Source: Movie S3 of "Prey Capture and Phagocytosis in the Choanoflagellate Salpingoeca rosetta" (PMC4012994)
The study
The authors use live light microscopy and electron microscopy to describe how the choanoflagellate S. rosetta, which eats bacteria, captures and ingests prey. They compare rosette colonies with single "thecate" cells, which attach to a surface by a secreted goblet-shaped theca. Each cell has one apical flagellum surrounded by a collar of microvilli; the beating flagellum drives water currents.

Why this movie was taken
It looks at the surroundings of a thecate cell rather than at ingestion itself. A coverslip surface carrying live prey bacteria is filmed by phase-contrast time-lapse, before and after an S. rosetta cell is present. No fluorescent marker or drug treatment is mentioned. Bacteria on the surface are phase-dark rods; the choanoflagellate is a phase-bright cell. The paper does not identify the bright object at the upper right. Single panel, 181 frames; the printed clock (hh:mm:ss) runs from 00:00:00 to 04:59:00, on average about 100 s per frame. No scale bar is visible in the two frames seen.

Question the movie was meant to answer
Does the presence of a choanoflagellate affect the number and distribution of bacteria on the surface around it, and if so, when and where?

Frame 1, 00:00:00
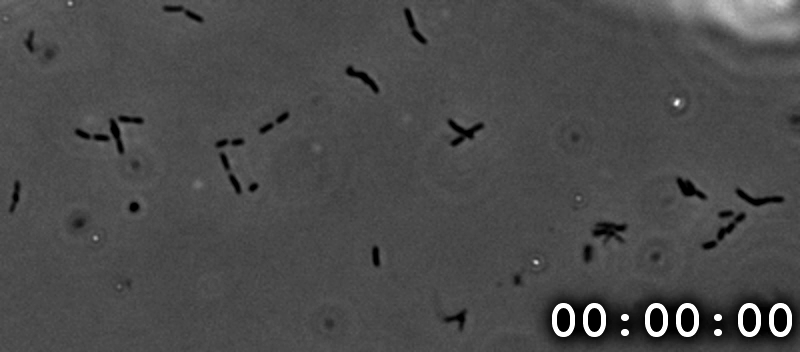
The system is a predator and its prey sharing a glass surface. The prey are live bacteria that can attach, grow and divide there. The predator, a thecate *S. rosetta*, anchors itself by its secreted theca. In choanoflagellates generally, the beating apical flagellum drives water past the cell, drawing suspended bacteria onto the microvillar collar, where they are held and then engulfed. That same current could affect the nearby surface in opposing ways: it could deliver bacteria that stick to the glass, or the cell could strip and eat those already attached. Comparing the surface before and after a cell is present should separate these outcomes, provided bacterial division is also counted.

For now the bacteria appear to be without a predator on this patch. I see no recognisable collared cell among them, though the large bright object at the upper right edge is unidentified. A few dozen rods lie scattered in small groups with bare glass between them, and no focus of accumulation. Many sit end to end in pairs, short chains or bent V shapes, suggesting recent division with daughters staying together, although one frame cannot show growth. Fainter, blurred bodies are probably bacteria out of the focal plane, possibly a suspended supply. This is the baseline.

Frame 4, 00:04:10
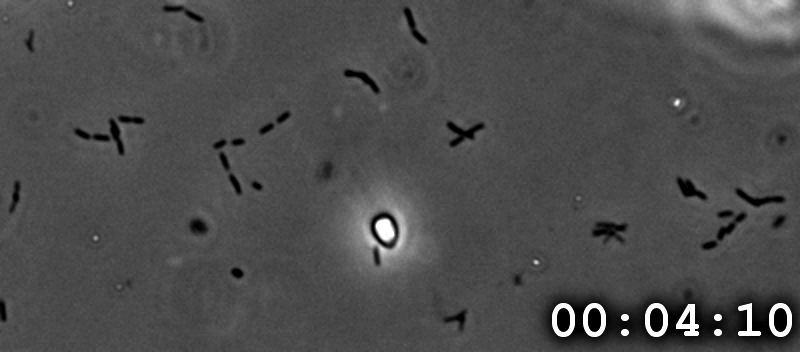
A choanoflagellate has joined the bacteria: between 00:00:50 and 00:02:30 a phase-bright cell came to rest beside a lone attached rod, ending the predator-free baseline. Its arrival was not caught, but a motile cell probably swam in and settled; in *S. rosetta*, swimming cells can attach and secrete a theca. By 00:04:10 the cell has stayed put but shifted slightly, and its outline has gone from teardrop to rounder oval. It may be pivoting or changing shape as it anchors, though collar, flagellum and theca are not resolved.

The attached bacteria have not yet responded. The neighbouring rod and nearly all the surrounding chains remain in place, so there is no early stripping or build-up around the predator. The blurred bodies differ from frame to frame, which supports a suspended supply. A rod near the right-hand cluster was gone by 00:00:50, before the cell appeared, so bacteria also leave without it.

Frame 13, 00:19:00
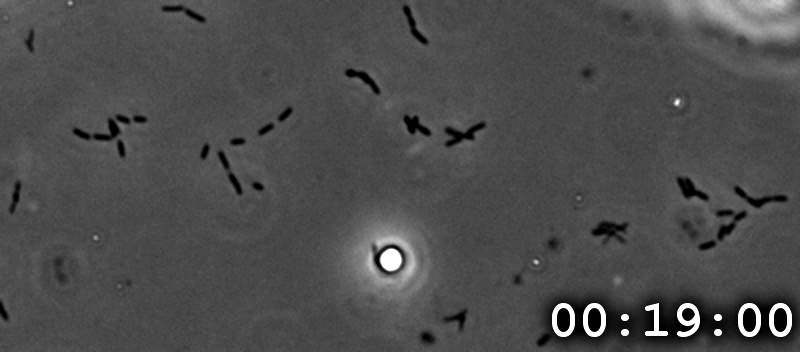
The predator was still not fixed at 00:04:10. Between 00:05:40 and 00:09:10 it moved about one body width, from the end of the neighbouring rod to its side, and since then has only wavered slightly. Its oval outline has become circular with rings around it, probably because the cell has tipped up and is now seen end-on, though it may simply have rounded up. The rod stays on the glass, partly overlapped, so contact with the predator has not meant capture.

The bacteria change in two ways. In the left-hand cluster, a long rod has split into two separated pieces, consistent with daughters parting after division. A clump of several rods also appeared beside the X-shaped group between 00:12:30 and 00:14:00 and has stayed, too sudden for growth, so it was delivered from suspension. The predator's current may have helped, but the clump lies several body widths away, so chance settling is equally plausible. There is no build-up next to the cell yet.

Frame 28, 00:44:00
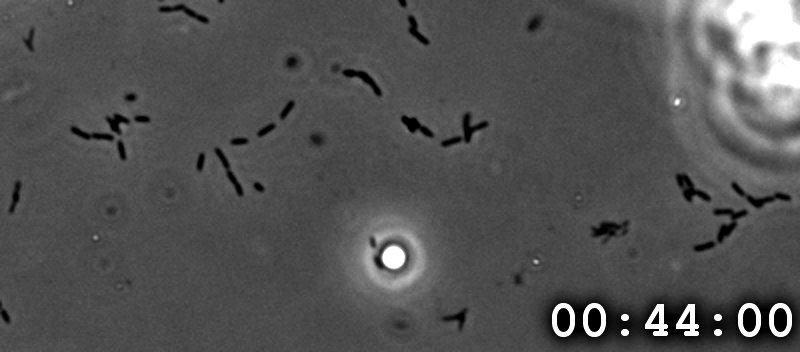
The predator is now holding one site, while the attached bacteria around it grow in place rather than gain members. Since 00:19:00 the choanoflagellate has wavered by about half its width around the same spot, turning briefly oval at 00:32:30, consistent with a cell tethered from below, though no theca is resolved. Two short dark bodies now lie along its left side where one rod was visible. That could be division, a newly attached bacterium or a rod partly hidden by the cell.

The settled chains are active: rods that stay put lengthen at roughly 40% per hour, so division can add bacteria without any arrival. Attachment is also reversible. A bacterium joined the rod at the left edge by 00:35:50, stayed through 00:39:00 and was gone by 00:44:00, too far from the predator to implicate it. In the X-shaped group the rods swing apart and back together repeatedly while staying in contact, so they are probably held at one end and pushed by flow or by their own motion. The delivered clump persists.

Large ringed, out-of-focus bodies cross above the glass at 00:30:50 and 00:35:50, probably other swimming choanoflagellates. The unidentified bright body moved farther into view after 00:39:00, yet the nearby bacteria stayed put, so it probably lies above the glass.

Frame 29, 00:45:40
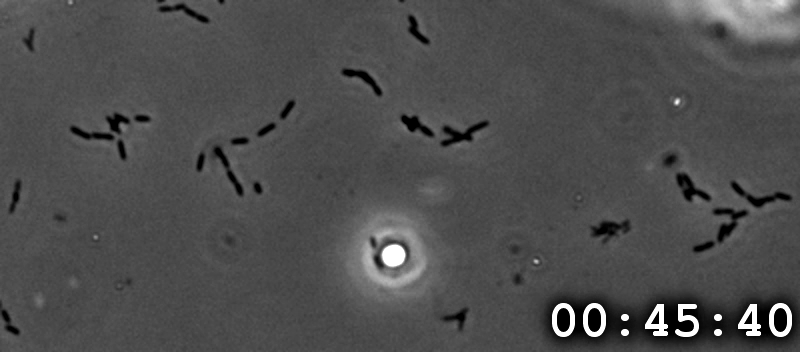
Bacteria tethered to the glass are being jostled, while the predator has no visible effect on their numbers. In the X-shaped group, the rod that stood upright at 00:44:00 has swung back across its neighbours within 100 s. Such a fast, reversible swing is too quick for growth and fits rods held at one end and pushed by flow or their own motion. The source of any flow cannot be told from here.

Exchange with the suspension continues. A second rod now touches the one at the lower-left edge, far from the predator, and most of the blurred bodies have been replaced by others. The choanoflagellate holds its site, with the same two dark bodies along its side, so there is neither new accumulation nor clearance there.

The unidentified bright body has withdrawn most of the way out of view, leaving the rods nearby undisturbed, which strengthens the case that it moves above the glass.

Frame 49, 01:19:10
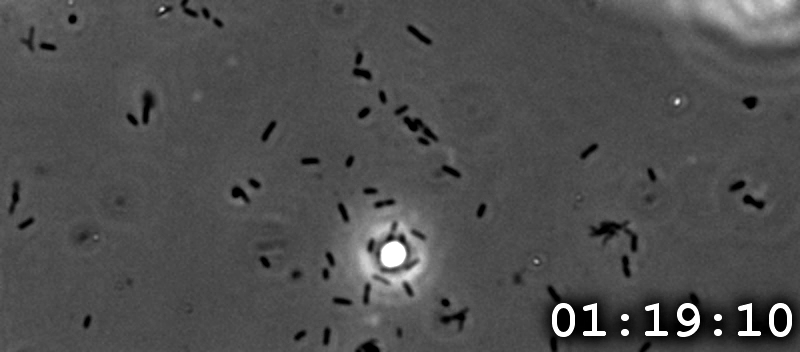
The surface population is now reorganising around the predator, the first clear sign of local accumulation. Two lone rods settle within about three cell widths of the choanoflagellate at 00:49:10 and 00:50:50. A few more join by 01:02:30, a loose ring has formed by 01:07:30, and well over a dozen rods now lie in or just outside its halo. One early rod creeps about a cell width toward the predator by 01:04:10, but tracked rods in general show no inward drift, and division of the original two could not supply so many, so most were recruited from suspension. In a related choanoflagellate the flagellum sends its waves away from the cell body (PMC7616088). An upright attached cell would therefore probably draw water in past the nearby glass and push it away from the surface, carrying suspended bacteria within reach of attachment. Attraction to released substances could also contribute. Several rods keep their places from 01:07:30, so they are not promptly eaten.

Farther away, the old chains break up from about 00:54:00 and the left-hand and right-hand clusters mostly go. Rods that stay now lengthen at only about 10 to 15% per hour instead of 40%. The bacteria themselves have changed state, which may have released single cells and helps explain the delay. A dark clump also lands below the cell at 00:55:50 and stays.

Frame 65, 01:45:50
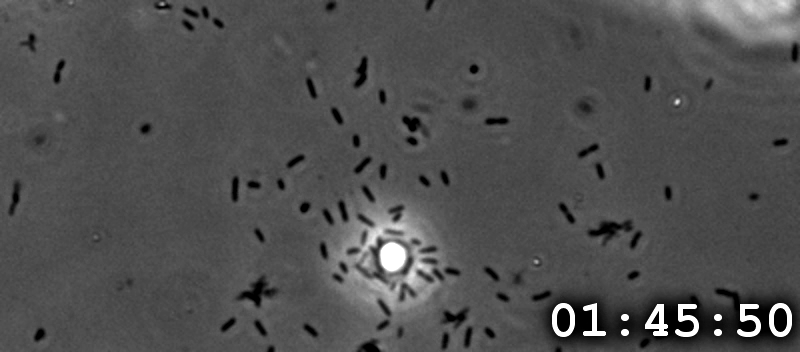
Recruitment to the predator's surroundings now outpaces loss, so the loose ring has become a crowd, with roughly twice as many rods in the choanoflagellate's halo as at 01:19:10. The gain is gradual, and new rods fill gaps on all sides, as expected if a steady feeding current keeps bringing bacteria to the glass.

The crowd is not static. One rod up and to the left of the cell holds its place throughout, but a group just above it disappears between 01:27:30 and 01:32:20, and rods against the cell are repeatedly rearranged. Attachment there is therefore only partly stable. Lost rods may have detached or been eaten; no ingestion is resolved. Several rods on the right now point toward the cell, perhaps aligned by flow while held at one end.

Accumulation also extends outward, especially above and to the left, while the far left stays sparse. A clump landed lower left by 01:24:10 and stayed, but such deliveries also occurred before the ring formed.

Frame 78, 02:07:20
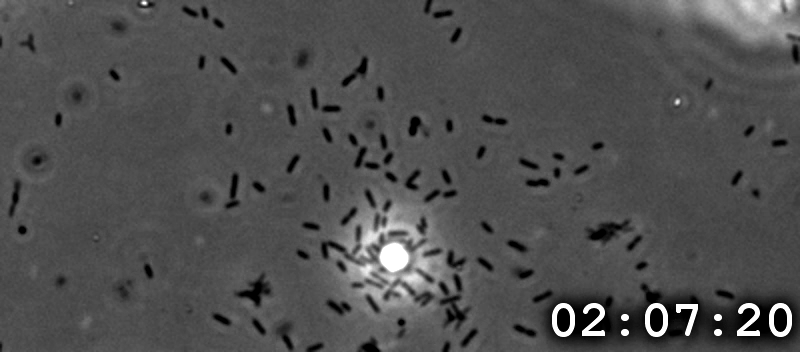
The predator's crowd is still growing, both beside the choanoflagellate and farther out, as recruitment outpaces loss. The halo gains about half again as many rods, many of them arriving on all sides in the last 100 s. The strip just above it fills, a smaller group forms to the upper right, and the far left gains only scattered, often short-lived visitors. This lopsided outer spread suggests the current delivers bacteria unevenly, perhaps because the cell is tilted. Division probably adds little, since settled rods that stay put lengthen by only about 10% per hour.

Close to the cell, some bacteria are firmly held: the rod to its upper left stays throughout, and the inward-pointing rods on its right persist until 02:04:10. By 02:07:20 that row has broken up, while more rods lie below the cell, so turnover continues without net clearance. Rods just above the cell lie across its edge instead of pointing inward, which weakens my suggestion that flow alone sets their alignment. A clump touching down to the lower right at 02:00:50 is gone by 02:04:10, so arrival does not guarantee attachment.

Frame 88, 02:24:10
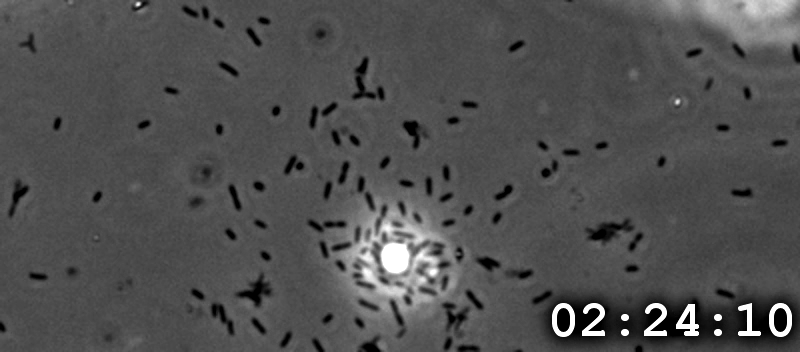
The bacterial carpet around the predator is now closer to a balance between arrival and loss. In the belt above the choanoflagellate many positions have changed hands since 02:07:20, but the number of attached rods is about the same, so the outward growth I described has paused there. The group to the upper right has also been largely replaced, while the far right gains a few scattered rods.

The halo is different: it stays densely packed, and some rods there are firmly held. The rod to the upper left remains, and another lies against the cell's upper edge throughout. About 17 minutes beside a feeding cell without being eaten suggests the collar does not readily reach bacteria stuck to the glass, though no feeding is resolved. Inward-pointing rods have reassembled on the right by 02:19:10, while the rod above still lies crosswise. Local flow may orient some rods, but crowding or how each is attached probably matters too.

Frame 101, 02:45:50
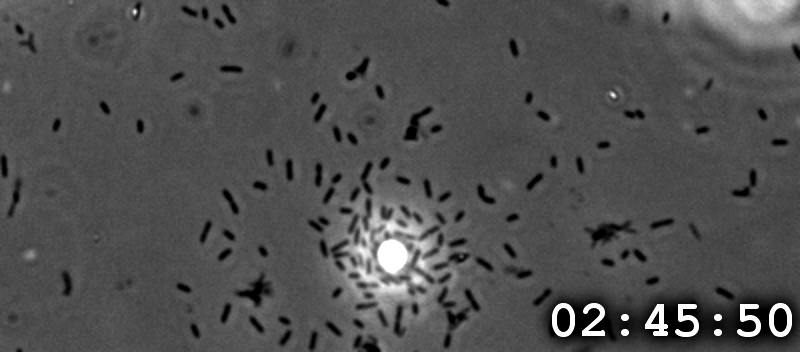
The predator's crowd is still gaining modestly, with new bacteria now going mainly into the halo while the outer belt thins slightly and keeps exchanging rods. The lower right of the halo was a disordered patch at 02:24:10, with a small unidentified bright body in it. That body is gone by 02:35:40, and separate rods pointing toward the choanoflagellate have filled the space, an arrangement that largely lasts to 02:45:50.

Similar inward-pointing rods lie to the left of and below the cell, which revives the idea that flow converging along the glass swings bacteria held at one end. Rods against its upper edge still lie crosswise, so crowding or attachment probably overrides flow there.

A few rods at the halo's upper right margin keep their places for the full 22 minutes, so firm attachment extends beyond the predator's immediate edge. Net gain continues without visible clearance; ingestion remains unresolved, and division may supply some of the new rods.

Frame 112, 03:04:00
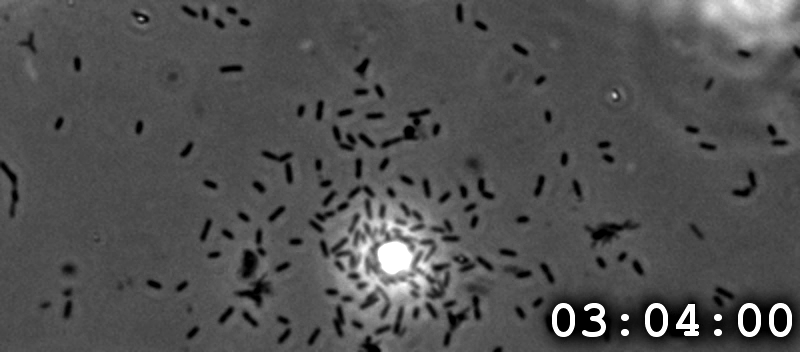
Recruitment has resumed in the outer belt while the inner halo stays nearly full, so the choanoflagellate's zone of attached bacteria is again growing mainly outward. The group above the predator gains separate rods stepwise from about 02:52:20, reaching roughly half again to twice its earlier number. More rods also settle left of the halo and at its upper right. These scattered additions within minutes point to delivery from suspension more than division. Limited open glass beside the cell may shift settlement outward, though uneven flow could do the same.

Some bacteria are firmly held: a V-shaped pair at the halo's left edge and several rods along its upper margin last the full 18 minutes. Elsewhere attachment fails, as a tangle left of the halo at 02:52:20 has loosened by 02:55:40. Rods at the lower right crowd into a disordered patch by 03:00:40, so the inward-pointing order there was temporary.

The predator's outline turns lobed at 02:57:20, round at 03:00:40, then irregular again. It may be changing shape or tilt, or bacteria may overlap its edge; this is not evidence of ingestion.

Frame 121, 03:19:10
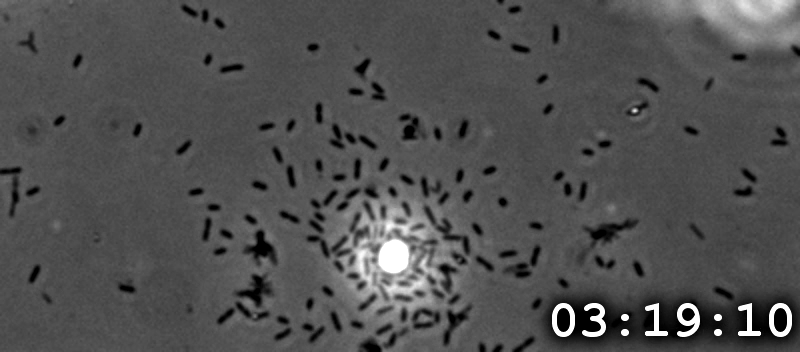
Attachment and loss are again nearly balanced around the choanoflagellate. The halo stays packed, and the belt above loses a few rods from its middle while others settle at its sides, so the outward growth noted at 03:04:00 has not continued there.

Delivery from suspension is unusually clear: the blurred body left of the halo at 03:04:00 is replaced by a sharp, branched clump almost beside it by 03:05:40, probably the same aggregate sinking onto the glass. It stays, whereas a tangle at the upper right at 03:09:10 is gone by 03:12:30. Another on the halo's edge nearby then loosens, so bacteria can arrive in bulk and be retained or dispersed.

Retention is firm in places. Three rods in the upper belt hold throughout, and the chevron of angled rods right of the predator survives to 03:19:10 with only small shifts. The disordered lower-right patch opens partly: its lower end separates into single rods, while a compact dark body with a short chain stays. More rods now lie crosswise below the cell, further weakening converging flow as the sole explanation for orientation. Ingestion remains unresolved.

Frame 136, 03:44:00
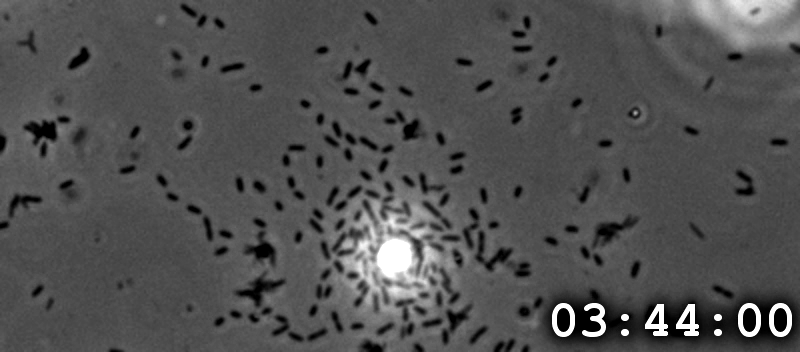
The choanoflagellate's surroundings are again gaining bacteria, mainly in the outer belt, while the halo stays full. The middle of the belt above the cell, thinned by 03:19:10, refills with separate rods from about 03:27:30 and stays filled to 03:44:00, so that loss was temporary. Such scattered arrivals point mainly to settlement, though some division could be included.

Retention is a patchwork. Several rods along the halo's upper right and a pair farther right hold for the full 25 minutes, as do the aggregates flanking the predator, while a lower-right tangle at 03:22:30 loosens by 03:27:30. By 03:44:00, rods right of the halo have regrouped into a new tangle, and a dark band lies against the cell's right edge. This may be bacteria packed against the cell, but neither collar capture nor ingestion is resolved.

Far to the left, one clump appears by 03:27:30 and persists, and a larger one has arrived by 03:44:00. Bulk delivery therefore also happens well away from the predator, so the nearby aggregates cannot be credited to its current alone.

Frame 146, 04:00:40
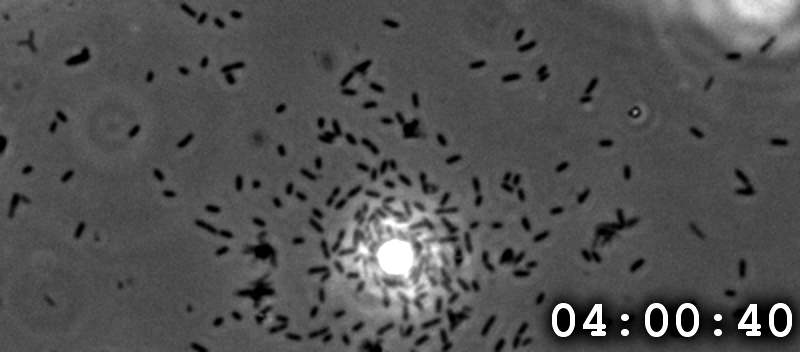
The crowd around the choanoflagellate keeps roughly its overall size, but attachment is shifting from patch to patch. Rods thin out in the belt above the cell and in the lower-left halo, the latter from about 03:52:30. Those in the halo may have detached or been eaten, though its glare could hide a few. Meanwhile, rods gather stepwise just right of the halo, with a small cluster there by 04:00:40, so settlement still offsets loss.

The large clump that reached the far left by 03:44:00 shrinks within minutes, changes position and is gone as a clump by 03:57:30, leaving separate rods. The two aggregates beside the predator persist, but so does the smaller far-left clump, so proximity alone does not decide retention.

The dark band against the cell had vanished by 03:47:20, so it was not lasting packing. Nearby, an inward-pointing rod on the right holds throughout, showing firm attachment within a changing crowd. Ingestion remains unresolved.

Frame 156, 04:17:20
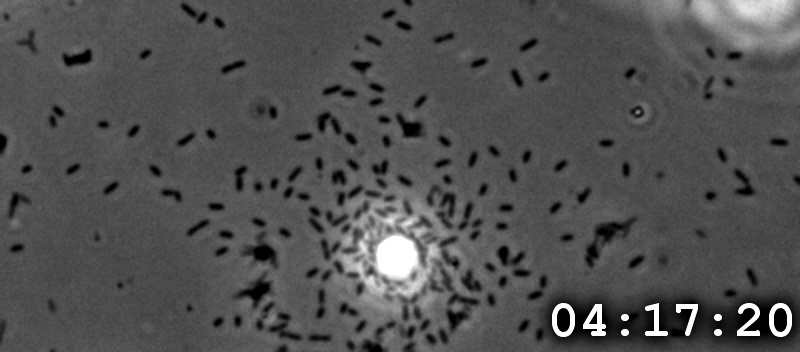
The choanoflagellate's bacterial crowd is redistributing rather than growing. Rods join the upper end of the belt from about 04:04:00, drawing it out into a loose column, but its total is unchanged, so others are lost nearer the cell. Rods settle singly between the halo's upper right margin and open glass, mainly by 04:12:20, while the glass below the cell loses several and the group just right of the halo at 04:00:40 disperses. Such scattered exchange within minutes again favours settlement from suspension over division.

Some attachments are firm: a small dark body and a compact clump beside the halo's right edge hold throughout, as do the two left-hand aggregates. By 04:14:00, rods again form a dark arc along the predator's right edge, but a similar band was short-lived, so this is not evidence of capture.

The predator's bright profile widens by about a seventh here, part of a widening that has run since it settled: it is now about twice as wide as at 00:19:00. For a sphere that would mean roughly eight times the volume, too much to credit to growth of one cell in four hours. The cell may instead be rising out of focus or tilting, with scattered light enlarging its outline. Ingestion remains unresolved.

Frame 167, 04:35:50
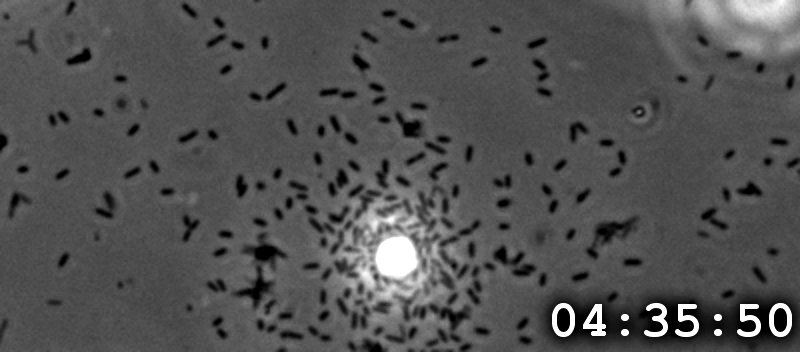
The choanoflagellate's halo is again gaining attached bacteria, chiefly on its lower side. Rods collect stepwise below the cell until, by 04:35:50, they surround it more evenly; that side still had room at 04:17:20, so "full" overstated it. At the halo's upper right, two long rods arrive by 04:29:00 and 04:32:30 and stay. Settlement from suspension probably dominates, though division of held rods could add some.

Settlement also rises well away from the predator. About ten cell widths out, bacteria increase by nearly half, mostly as scattered rods to the upper left and right, while the loose column above the predator keeps its general shape. Part of the late gain is therefore field-wide and not centred on the cell. A far-right group tightens into a dark clump by 04:25:40 and opens by 04:29:00, whereas the aggregates flanking the predator hold. One long rod upper left seems to shift leftward in small steps after 04:24:00, perhaps slipping along the glass, although it could be successive arrivals.

The predator's bright profile holds its width over these 18 minutes, too short a pause to show what caused the earlier widening. Ingestion remains unresolved.

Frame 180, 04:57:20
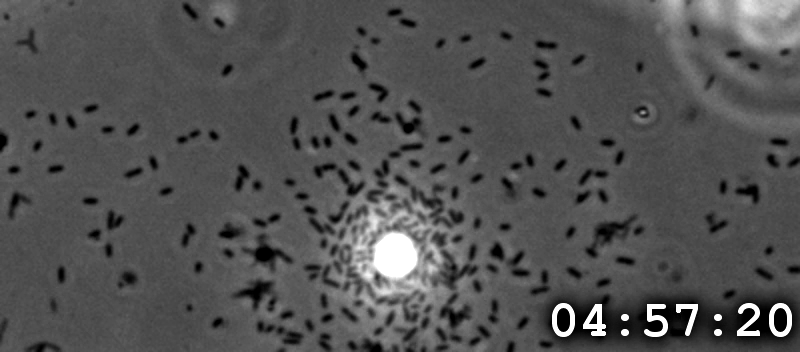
The choanoflagellate's crowd is near a steady state, with its packed halo maintained by exchange while attachment farther out shifts between patches. The belt above the cell fills in on its left side. To the right, rods settle one by one beside the right-hand aggregate, forming a foursome by 04:50:40 that stays, whereas the upper left loses a compact clump by 04:42:20 and then most of its scattered rods. The long rod there is gone by 04:39:10, so whether it was slipping remains unsettled.

At the far right, rods at one spot swing, almost vanish at 04:45:40, then return, while an L-shaped clump beside them holds. This suggests patches of glass, or residue left there, that readily hold bacteria. The flanking aggregates also last.

A blurred bright body over the lower right at 04:50:40 is gone by 04:54:00 with the rods beneath it largely undisturbed; it is possibly another choanoflagellate swimming above the glass.

Nearly five hours in, this predator is surrounded by more attached bacteria, not a cleared zone; ingestion remains unresolved.

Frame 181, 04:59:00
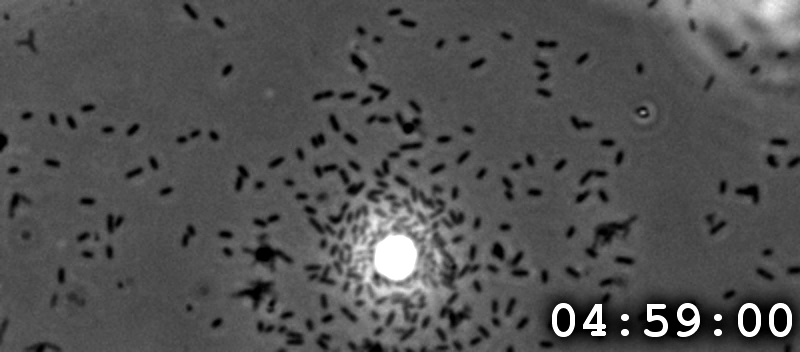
The choanoflagellate's bacterial crowd ends in dynamic balance: over these last 100 s individual rods are exchanged, but the packed halo and the belt above it keep about the same number. Rods leave the belt's left side while others appear closer to the halo. To the right, a second rod joins one in a V, too quickly for division. A fuzzy clump left of the halo is reduced to a single rod, while the foursome and the flanking aggregates hold. The unidentified bright body changes position and outline again without displacing most of the rods beneath it.

Over five hours, attached bacteria became densest around the predator, starting about an hour after it settled. Close to it they now cover about a third of the glass, against about a twentieth some ten cell widths away, where cover has itself tripled. Delivery by its feeding current, with variable retention, remains the best explanation. Division can add only a little, since held rods have lengthened by roughly 10% per hour or less since the crowd formed; attraction to released substances is not excluded. With one cell and no parallel predator-free patch, the movie shows association in place and time more firmly than cause. Ingestion was never resolved.

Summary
A thecate *S. rosetta* shares the glass with live bacteria that attach, detach and divide. At 00:00:00 only scattered rods and short chains are visible. The choanoflagellate appears between 00:00:50 and 00:02:30, shifts about one body width by 00:07:30, then holds its site. For the first 45 minutes bacteria stay sparse around it, while rods in the chains lengthen by roughly 40% per hour. From about 00:57:30 separate rods collect beside it, forming a loose ring by 01:07:30, while the older chains break up and rod growth slows to about 10% per hour. By 02:45:50 rods crowd its halo and extend into a belt above. Through 04:00:40 to 04:59:00 the crowd persists and thickens slowly and unevenly, though individual rods come and go.

Choanoflagellates are known to draw water with the flagellum and catch bacteria on the collar. Side views in the same study show the collar pointing away from the surface, and one cell raised about a cell width on its stalk. Here that current probably draws suspended bacteria past the nearby glass, where some stick and others leave. Clumps landing from suspension support delivery. Attached rods show no general drift toward the cell, so crawling inward does not explain the crowd, and slow growth leaves little room for division. Attraction to released substances could add to it. Flagellum, collar and ingestion are never resolved here.

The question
The movie answers this partly. It clearly shows when and where bacteria increase: few lie near the choanoflagellate at 00:45:40, the ring forms by 01:07:30, and 02:45:50, 04:00:40 and 04:59:00 show the highest density close around it, thinning outward. At the end bacteria cover about a third of the glass close to the cell, against about a twentieth some ten cell widths away. No lasting cleared zone forms.

Cause is less certain. The predator-free baseline lasts under two and a half minutes, there is one cell and no parallel empty patch, and cover far from the cell also triples. A general rise in settlement could therefore explain part of the gain, but not easily its centring on the cell. The lower surroundings are cut off by the frame.

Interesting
1. Accumulation lags the predator's settlement by about an hour and coincides with a change in the bacteria: chains disperse, growth of attached rods drops severalfold, and rods later become shorter. The bacteria may have been running short of nutrients or oxygen and become more dispersed, or the predator may have needed time to build its stalk and feeding posture. The coincidence is clear, the cause uncertain. Track beads and bacteria around newly settled cells, adding bacteria of different culture ages and including predator-free patches.

2. Some rods stay beside the predator for 17 minutes or more. A raised cell with its collar facing away would leave bacteria on the glass out of reach, so attachment may be a refuge, or a reserve eaten if they detach. Persistence is well supported, protection is not. Follow labelled attached and suspended bacteria together, resolving ingestion.

3. The choanoflagellate's bright profile more than doubles in width between 00:07:30 and 04:59:00, nearly continuously and from before the crowd formed. As a sphere that would mean about a tenfold volume gain, and a feeding cell seen from the side in the same study keeps its width for nearly three hours. Rising out of focus on a lengthening stalk, tilt or scattered light is more likely than growth, but none is shown. Measure height and volume in three dimensions with a membrane label.

